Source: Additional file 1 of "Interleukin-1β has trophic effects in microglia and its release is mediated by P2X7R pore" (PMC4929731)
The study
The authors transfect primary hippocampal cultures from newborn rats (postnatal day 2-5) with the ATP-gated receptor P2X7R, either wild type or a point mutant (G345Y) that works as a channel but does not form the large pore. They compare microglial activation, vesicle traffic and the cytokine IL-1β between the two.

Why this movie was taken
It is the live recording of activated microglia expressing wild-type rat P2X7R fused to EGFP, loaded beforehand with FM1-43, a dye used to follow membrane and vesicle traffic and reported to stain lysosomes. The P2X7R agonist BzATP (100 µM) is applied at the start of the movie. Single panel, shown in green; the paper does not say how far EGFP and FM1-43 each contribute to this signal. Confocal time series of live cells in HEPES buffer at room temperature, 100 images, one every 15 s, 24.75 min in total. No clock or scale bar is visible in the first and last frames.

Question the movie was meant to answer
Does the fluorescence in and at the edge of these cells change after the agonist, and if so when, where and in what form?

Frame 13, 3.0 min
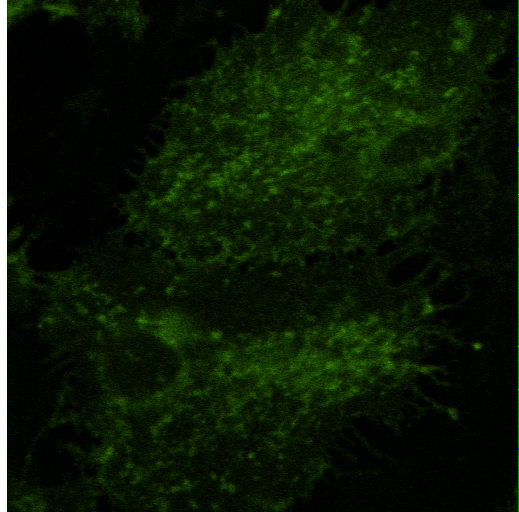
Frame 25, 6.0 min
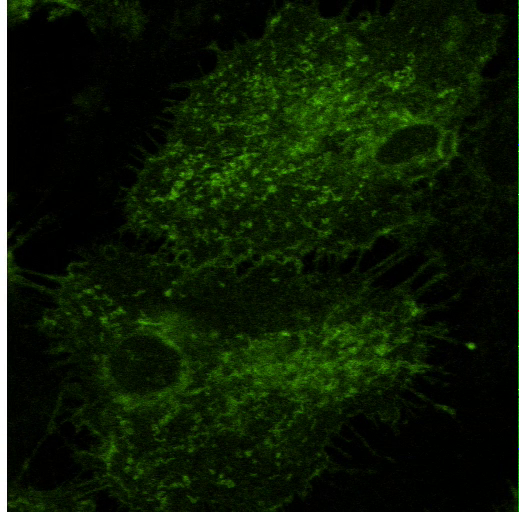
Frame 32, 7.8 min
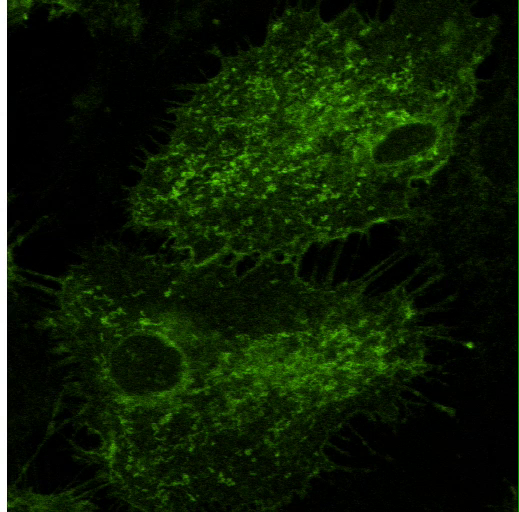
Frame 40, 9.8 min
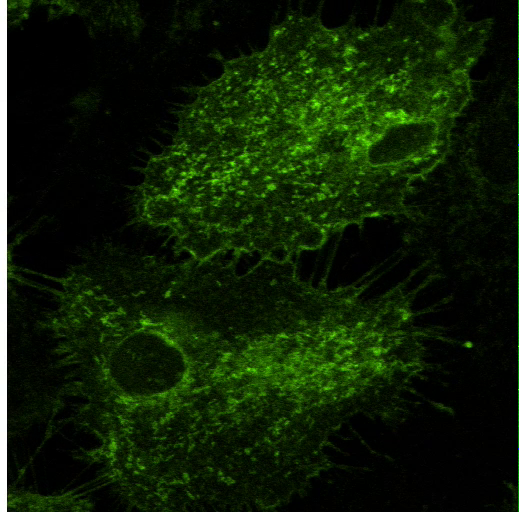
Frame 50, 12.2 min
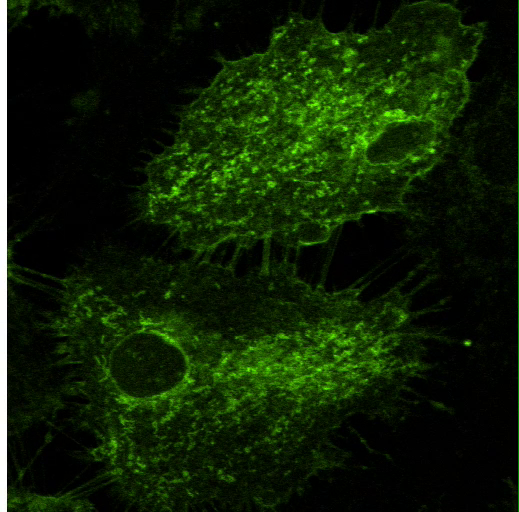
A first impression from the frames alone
The labelled organelles could be mitochondria or ER that later round up, not only lysosomes or vesicles. Seen: many small rods and threads fill the cytoplasm, some aligned and curving around the lower nucleus. They brighten mostly in place, and in the upper cell give way to rounder, blurred spots after about 16 min. Known: FM1-43 is cationic and amphiphilic, so dye that reaches the cytosol can stain intracellular membranes. Strong P2X7R activation is linked to mitochondrial damage. Inference: their number, shape and immobility fit a mitochondrial or ER network as well as a vesicle pool, and the change to round spots might be fragmentation or swelling. If so, much of the gain would report dye entry rather than vesicle traffic. The rising focal plane could create the rounding.

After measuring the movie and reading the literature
Dye may stain inner membranes, not just vesicles
After the receptor is switched on, the green signal builds up throughout both filmed cells on fixed rods and, clearly in one of the two, on a ring around the nucleus, which suggests but does not prove that dye reaches internal membranes; the later change from rods to round spots is not separable from loss of focus.

No marker, separate dye channel, z-stack or second movie exists, so organelle identity and dye entry cannot be tested here. What follows concerns two cells in one movie.

P2X7R is an ATP-gated channel that, under strong stimulation, admits large cations. FM1-43 is a membrane dye, used by the paper to follow vesicle release after BzATP. The first reader asked whether the bright structures are vesicles at all.

The structures are real. Between frames 7 and 8 both cells fill with spots and rods, and mean signal then roughly doubles by frame 57 before declining. Over minutes the structures barely move, 0-2 pixels in most comparisons, although they cannot be matched well across the whole movie. Around the lower nucleus a continuous rim forms: it stands above both sides at 88-92% of angles at frames 50-61, against 52-73% for the same search in plain cytoplasm. The upper nucleus gives 60-77%, not clearly above control, so the rim counts in one of two cells. Mean perinuclear signal nevertheless rises about 2.8-fold in both. A nuclear rim suggests nuclear envelope or ER, and is not expected of lysosomes or small vesicles under the surface. Dye reaching internal membranes is therefore my best explanation, at about 0.6. The rods resemble mitochondria by eye, but a thread-length test failed against randomised images.

The rounding does not survive. Spot elongation rises and falls with image sharpness along the same curve, and blurring sharp frames reproduces the upper cell. The lower cell is slightly rounder than predicted, with intervals just reaching zero, and the measure is only moderately sensitive. One of four bright landmarks dims and returns, consistent with focus moving.

The chief threat is that focus also changed at frames 7-8, and sharpness improved until about frame 44. Receptor-EGFP already in the ER could then have come into view. The continued rise of band-averaged signal, and a lower-cell level at frame 100 about twice that at frame 1, argue against this as the whole cause. Surrounding areas give no clean control: only three of six patches simply fade.

The paper does not discuss dye entry in the passages read. Its Fig. 5a shows the ring undescribed, Fig. 4a shows FM1-43 filling the cell body after ATP, and its mutant and oxATP data fit either reading. FM1-43 entry through other channels, P2X2 included, is known. What remains new is the possible extension to P2X7. Co-labelling with held focus and separate channels would decide.

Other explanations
(a) Lysosomal vesicles fusing with the surface (authors): about 0.2 as main source. For: they state FM1-43 labels only lysosomes in astrocytes, and report LAMP-1/IL-1beta/P2X7R overlap. Against: cytoplasm-wide gain, nuclear rim in 1 of 2 cells, little movement over minutes where fused puncta are said to fade in 100-180 s. Fusion at the cell edge was not measured and is not excluded.
(b) Focus change at frames 7-8 exposing receptor-EGFP already in ER: about 0.2 as main source, and a likely contributor to the step. For: dot falls 130 to 70 and upper-right blob 142 to 84 at frame 7; Fig. 1 cells show strong perinuclear EGFP, and EGFP in ER would also give a nuclear rim. Against: band-mean signal keeps rising in 2 of 2 cells to frame 61; lower-cell ROI at frame 100, when the dot has partly returned, is 47.6 against 22.6 at frame 1.
(c) True mitochondrial fragmentation or swelling: 0.1-0.15. For: P2X7-driven fission in BV-2 cells at 1 h; lower cell slightly rounder than blur predicts. Against: intervals include zero, arms overlap.
(d) Entry by lipid scrambling, other channels or endocytosis rather than the P2X7 pore: cannot be told apart here.

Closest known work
Nearest opened: PMC1779769 (passages). Same: FM1-43 passes through cation channels, and it cites Meyers et al. 2003 for P2X2 and TRPV1. Differs: sensory neurons, not P2X7; the passage names no organelle.
PMC10601989 (passages): FM1-43 enters hair cells by the transduction channel; cites P2X2/TRPV1 and non-endocytic FM4-64 entry into astrocytes. Not P2X7 or microglia.
PMC9861983 (passages): FM1-43 labelling after Piezo1 activation.
PMC6245559 (passages): BzATP 200 uM, mitochondrial fission in BV-2 at 1 h, Tom20; later and without FM1-43.
PMC13696883 (passages): scrambling changes probe entry; no FM1-43 or P2X7 passage.
PMC7948979 (passages): ATP/Ca2+-driven Hoechst uptake by another channel.
PMC6080412 (opened): P2X large-cation review, no FM1-43 match.
PMC5624784 (abstract only): P2X7 forms a dye-permeable pore.
Left as new: only the possible extension to P2X7 with FM1-43, seen as internal-membrane staining in microglia; unproven.

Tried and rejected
Rounding as biology: unproven. An earlier small-region test suggested more rounding than blur predicts at lower left (1.43-1.57 v 1.67-1.91); its sharpness match was inflated by noise, and the whole-cell, noise-subtracted test gives intervals touching zero. Skeleton length as proof of threads: failed. Nuclear rim as a feature of both cells: withdrawn after the control search, kept for 1 of 2. Surrounding cells as a falling control: only 3 of 6 patches. Ring-shaped organelles: seen by eye only, not claimed. Duplicate frames: none. Saturated pixels: constant near 3,580 from frame 1, probably the frame border.

